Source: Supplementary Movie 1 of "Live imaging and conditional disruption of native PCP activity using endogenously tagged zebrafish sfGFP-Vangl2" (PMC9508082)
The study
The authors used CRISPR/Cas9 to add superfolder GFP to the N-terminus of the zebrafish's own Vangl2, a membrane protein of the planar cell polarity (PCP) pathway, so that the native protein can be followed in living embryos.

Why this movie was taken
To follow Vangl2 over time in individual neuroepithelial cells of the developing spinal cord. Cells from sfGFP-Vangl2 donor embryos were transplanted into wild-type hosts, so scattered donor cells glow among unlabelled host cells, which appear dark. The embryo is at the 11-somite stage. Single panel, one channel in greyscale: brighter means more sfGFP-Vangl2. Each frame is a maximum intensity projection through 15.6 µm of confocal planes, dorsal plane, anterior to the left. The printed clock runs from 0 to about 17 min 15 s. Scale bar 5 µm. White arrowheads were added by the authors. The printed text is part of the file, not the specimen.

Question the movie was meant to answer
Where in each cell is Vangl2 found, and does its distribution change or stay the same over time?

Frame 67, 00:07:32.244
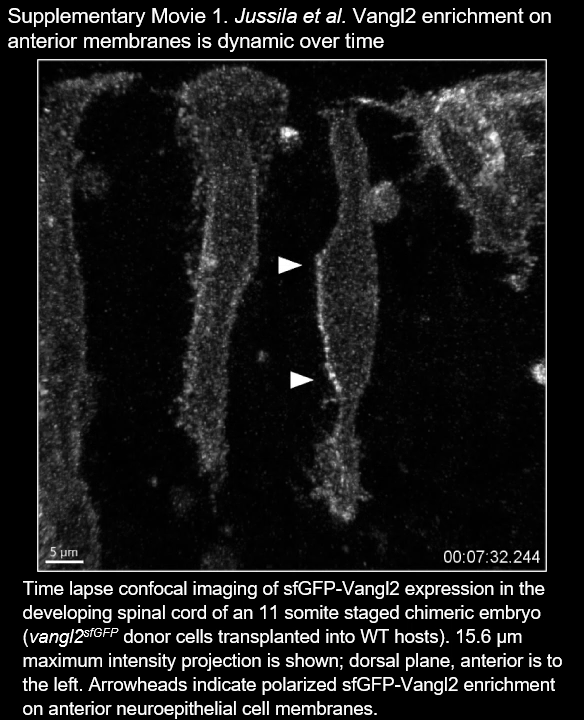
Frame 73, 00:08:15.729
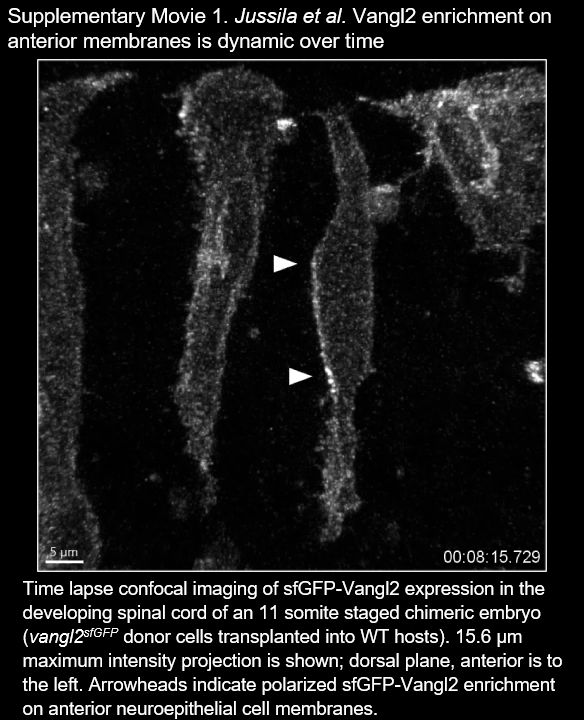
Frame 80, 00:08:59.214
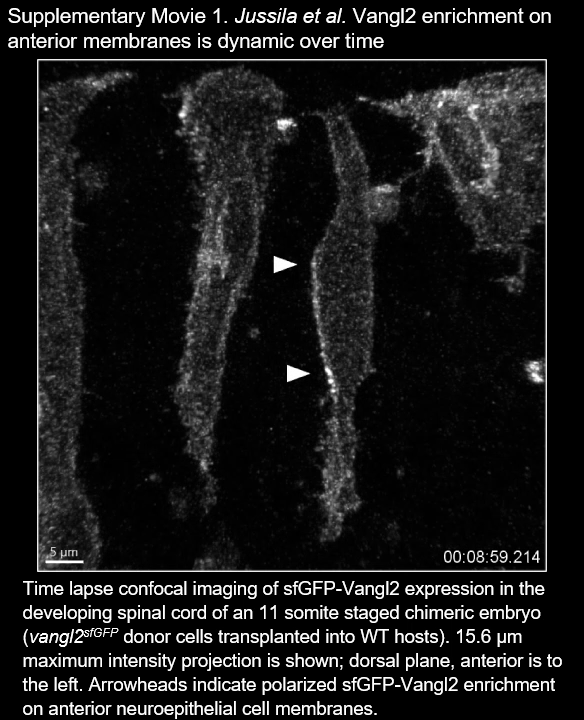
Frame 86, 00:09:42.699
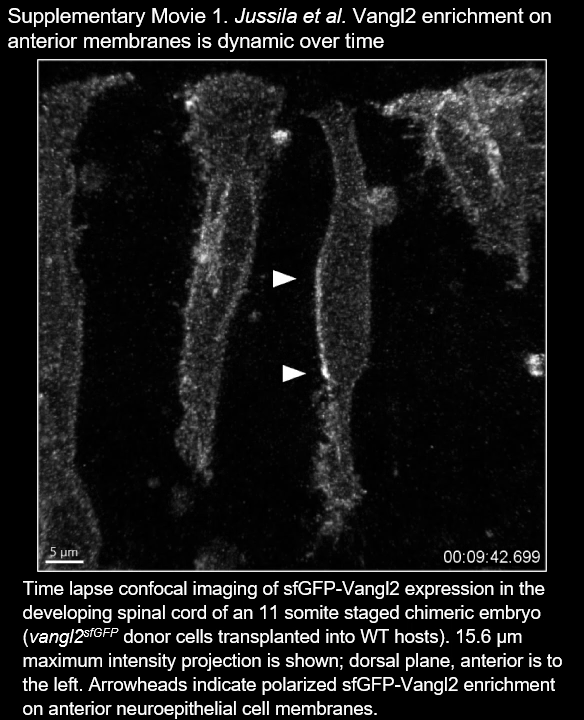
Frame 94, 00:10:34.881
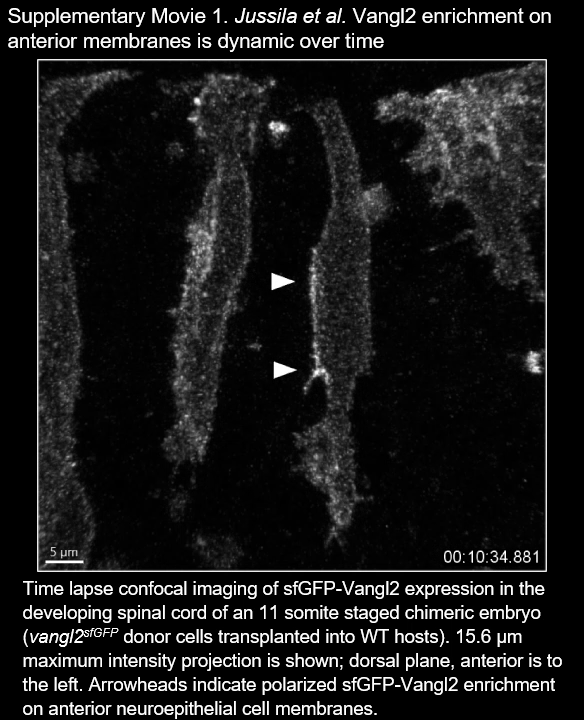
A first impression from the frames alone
A Vangl2-rich hook grows from, and is absorbed back into, the tip-side end of the polarized domain. A short Vangl2-positive wisp is at the neck at 7:32. A faint strand about 4 µm long appears there at 9:51 and becomes a bright hook at 10:34, with a dark gap between hook and neck. It fades at 11:18, is a spike at 12:01 and is gone at 12:45, when puncta fill the anterior line beside it. Most other protrusions of this cell, including the large tip swellings and basal processes, carry no comparable Vangl2. So this protrusion seems to draw on the polarized domain itself. It could be a filopodium, a retraction fibre held by an adhesion on a host cell, or membrane pulled into a neighbour as a step toward Vangl2 transfer. Vangl2 enrichment in retracting filopodia is reported for zebrafish motor neurons, but not shown here for this epithelium.

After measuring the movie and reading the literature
Vangl2-marked hook appears as cell neck narrows
In one cell, a 3.5-micrometre strand carrying the polarity protein Vangl2 stands out from the front side for about three minutes while the neck beside it is narrow; the paper already reports Vangl2 in such front-side protrusions, and what forms this one is untested.

What is missing comes first. The movie has no host, membrane or actin marker and no single planes, so what forms this hook cannot be tested. The one test of my own explanation that could be run gave a mixed answer.

These are tall, thin cells of the future spinal cord. The arrowheaded cell carries a bright line of Vangl2 down its anterior face, and where that line ends a hook stands out. The count is one hook in one cell. The 153 frames hold only 24 different volumes, about 45 s apart, and the hook is in four consecutive ones. It is 3.4-3.7 µm long in each, with median brightness 69-101 against at most 11 in background. It is real. It does not visibly grow, and it does not fade at 11:18. Its root is bright because it joins the polarized line; its outer third overlaps ordinary spikes.

While the hook is present the neck beside it is narrow. The width goes from 5.4 µm to 3.7-4.7 µm and then to 6.1 µm, and only the front edge moves. This holds at four thresholds. The gap between hook and neck contains signal before, is empty during and fills again after. One reading is a strand left at the old edge as the neck withdrew.

Several results limit that reading. The front edge of this cell withdrew by 9 px or more in 11 volume intervals, and only one left a signal clearly above the rest. The neck was equally narrow at frames 55-73 without a hook. The hook lies slightly outside the earlier outline in places, and that outline may already include a wisp. I therefore put a remnant strand at about 50% and an active filopodium at about 35%. A fold in projection remains possible. Transfer to a neighbour has no support.

The general finding is already in the paper: Vangl2 in active protrusions at the anterior membrane, marked in Movie 4 and Supplementary Fig. 3a, with 24 such cells counted. Fig. 3 shows Vangl2 on protrusions of donor cells in mutant hosts as well. Among the other movies, Movie 4 repeats the class; Movies 2 and 3 do not do so clearly. One Movie 4 protrusion appears as a sheet collapses, but this was judged only by eye. Vangl2 at tips of retracting motor neuron filopodia is the nearest result elsewhere.

What is left as new is a single coincidence between a Vangl2-marked strand at the end of the polarized line and a neck that narrows and widens.

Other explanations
1. Active Vangl2-positive anterior filopodium, as the authors describe (about 35%, raised). For: 10 of 11 withdrawals left no clear strand; the hook tip lies slightly outside the earlier outline; Movie 4 protrusions are bright and last many volumes. Against: no elongation was seen, though it could occur within one interval.
2. Edge-on fold, thin sheet, or overlap in the projection (about 12%). For: projection through 15.6 µm without a membrane marker. Against: a clear dark gap in 4 of 4 hook volumes; no second donor cell is seen there.
3. Membrane drawn into a neighbour before Vangl2 transfer (about 2%). For: host cells are unseen. Against: no Vangl2 spot was seen outside the outline near the site afterwards; the authors report no significant trans-endocytosis.
4. Noise or compression (about 1%): excluded by background traces.

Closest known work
Nearest: PMC9508082 (opened, source): same cells, reporter and stage, with Vangl2 in anterior protrusions reported and counted. Left as new: only that one such strand, at the end of the bright domain, coincided with the neck narrowing and refilling.
PMC4798406 (opened passages): GFP-Vangl2 at tips of retracting motor neuron filopodia, 11 of 84, never more than one time point. Differs: exogenous protein, neurons, tip enrichment; here the root is brightest and the strand lasts four volumes.
PMC8024337 (opened passages): GFP-Vangl2 on filopodia and cytoneme tips in zebrafish epiblast cells. Differs: tissue, stage, tip enrichment.
PMC8995095 and PMC11789279 (search openings only): protrusions of chick and mouse spinal cord progenitors; no Vangl2 in the openings.

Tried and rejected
Came out against or failed: (1) withdrawal as a sufficient cause: 1 of 11 intervals; (2) neck width as a sufficient cause: similar widths without a hook; (3) growth from the wisp at frame 67: not supported; (4) first edge detector jumped between speckles and was replaced; (5) automatic outline in Movie 4 left merged with other objects, and the overlay is visual only: the streak lies inside the earlier outline, where a sheet had been, not on its boundary; (6) actin in Movie 2: one bud only, beside an arrowhead and compression traces, no conclusion. Cannot be run here: adhesion, host membrane, actin in this cell, single planes. Bleaching: body grey level about 70 at frame 1, 27-36 from frame 61, so brightness was compared only within the later part.

